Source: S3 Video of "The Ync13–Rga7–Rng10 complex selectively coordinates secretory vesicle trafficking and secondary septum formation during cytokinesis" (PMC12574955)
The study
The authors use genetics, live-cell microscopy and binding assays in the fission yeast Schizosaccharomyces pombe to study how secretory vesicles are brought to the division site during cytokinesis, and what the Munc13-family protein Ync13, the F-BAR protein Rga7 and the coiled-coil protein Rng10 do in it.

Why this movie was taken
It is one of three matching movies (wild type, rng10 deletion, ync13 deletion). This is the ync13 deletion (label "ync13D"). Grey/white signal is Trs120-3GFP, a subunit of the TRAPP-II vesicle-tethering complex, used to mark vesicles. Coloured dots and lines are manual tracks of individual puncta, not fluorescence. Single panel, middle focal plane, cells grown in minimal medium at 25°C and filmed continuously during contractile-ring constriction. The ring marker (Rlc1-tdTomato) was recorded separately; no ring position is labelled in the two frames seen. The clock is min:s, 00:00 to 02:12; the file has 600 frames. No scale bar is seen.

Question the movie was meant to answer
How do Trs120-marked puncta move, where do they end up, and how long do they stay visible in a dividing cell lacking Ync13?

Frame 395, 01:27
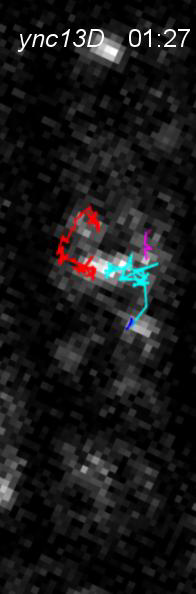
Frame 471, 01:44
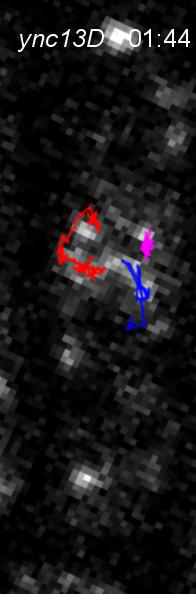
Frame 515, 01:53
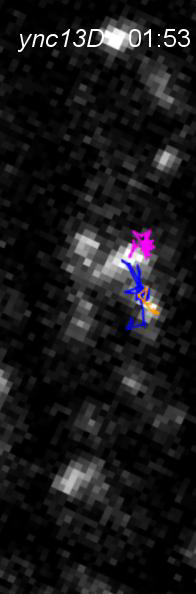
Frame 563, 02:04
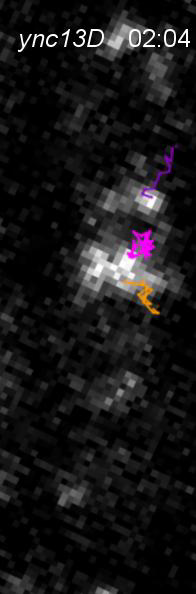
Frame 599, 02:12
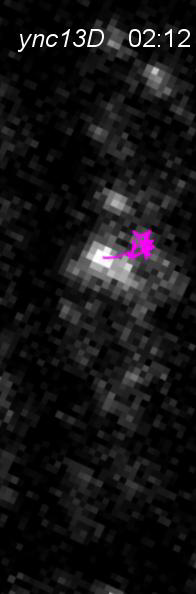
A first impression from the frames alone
A long-lived satellite cluster appears to move into the band and merge with it, which could cause much of the late band brightening. Seen: a compact Trs120 body sits just off the band at 01:45-01:49, lies nearer to it at 01:53, looks stretched and dimmer at 01:57, touches the band by 02:00, and is no longer separate at 02:04-02:08, when the band is large and bright. The notes explain the brightening by more arrivals or longer retention of vesicles. Inference: a large body, perhaps a late-Golgi element or a vesicle cluster, was absorbed whole. If so, part of the late signal is not accumulated docked vesicles and should not be read as slow fusion. The body is untracked, so its continuity between sampled frames is uncertain.

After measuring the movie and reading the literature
Bright vesicle-marker body joins band, explaining only part
In one dividing fission yeast cell lacking Ync13, a bright body carrying a vesicle-tethering protein slid into the band at the division site, but its signal could cover only about a third (a half at first) of the band's late brightening, and a similar join occurred in the one wild-type cell.

What cannot be tested here comes first: one focal plane, one colour and one cell per genotype cannot show membrane absorption or what the body is.

Trs120 marks carriers that bring wall-building enzymes to the fission yeast division site, and cells without Ync13 collect more of it there. The first reader saw a compact body beside the band that seemed to be swallowed late, and suggested it causes much of the brightening.

The movement is real in this cell. The body holds at about (84,229) during frames 442-484 and reaches (87,249) by frame 508; two trackers agree. As it moves, its old box loses 43 units and the left third of the band gains 40. The entry is not clean: the lobe dims and steps back at frames 518-526, and later tracking may follow the band instead.

The strong causal claim fails for the whole rise. At the peak (frames 561-580) the lost satellite signal equals 32% of the band's gain, and no more than 39% in any of 54 region and baseline choices. For the first step (frames 506-515) it equals 48%, range 20-63%, so there it may be the largest single source. The sum over the whole zone rises by 123-155 units in all 54 choices, against about 46-57 held by the body. This meets the reader's own refutation test. The rest of the cell does not brighten and overlay-free pixels agree.

Where the rest comes from is less certain. Magenta- and orange-tracked bodies are seen entering and the right third brightens as the orange one arrives. But the magenta body's old region lost far less than the band middle gained, so some source is unseen. The zone as a whole had been equally bright earlier, so the late total is not exceptional, though the band is.

The event is not confined to the mutant. In the one wild-type movie a body joins the band at frames 28-60 with a nearly conserved sum, 514 to about 490. This also shows that the measurement can detect a transfer. In the one rng10-deletion movie a comparable body stays outside, by eye.

The source paper reports puncta arriving, raised Trs120 and slower fusion, without this event or a time course by source. The nearest earlier work, PMC4833314, already describes Trs120 puncta, partly late-Golgi positive, travelling to the site. What is left as new is one example with a signal budget: a modest caution against reading all band signal as docked vesicles.

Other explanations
1. Fades in place while the band gains separately: 10%. Against: position shifts about 20 px before dimming. For: dimming at f518-526.
2. Passes above or below the band and only overlaps it: 25%. One focal plane; not testable here.
3. Focus, exposure or gain change makes the rise: 8%. Rest-of-cell does not rise; a dip at f491-496 exists, and local drift of out-of-focus band material into the plane cannot be ruled out.
4. Overlay or clipping artefact: 3%. Overlay-free pixels agree in direction.
5. Satellite causes most of the total late rise (first reader's strong form): 5%. At f561-580 no region choice exceeded 39%. At the first step, 20-63%, so a majority is possible there.

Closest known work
PMC4833314 (opened), the nearest: wild-type fission yeast; Trs120 puncta partly overlap the TGN marker Sec72, about 94% contain Syb1, travel to the division site, and stay about 8 s; delivered Syb1 puncta vary in shape, size and intensity, and tubulovesicular structures are suggested to contribute. Same: large and small Trs120 carriers arriving. Left as new: one example in a ync13-deletion cell with a signal budget.
PMC12574955 (opened): source paper, as above.
PMC12132233 (preprint of it, not opened). PMC9671497, PMC6703704 (not opened; abstract level only): budding yeast TGN and vesicle timelines.

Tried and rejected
A first script failed on a missing library (rerun). A circular aperture following the body overlaps the band after about f505 and was dropped for the budget. Continuity back to f201 failed: many samples at f305-435 find only the window corner on the band. A fixed 'one third at most' was too firm: the share is time- and region-dependent. Naming the magenta-tracked body as the measured source of the middle gain was withdrawn: its region lost only about 18. Focus, gain, clipping and overlay artefacts were tested as far as one plane allows. Fixed zone sums in S1 and S2 were not used to compare strains.

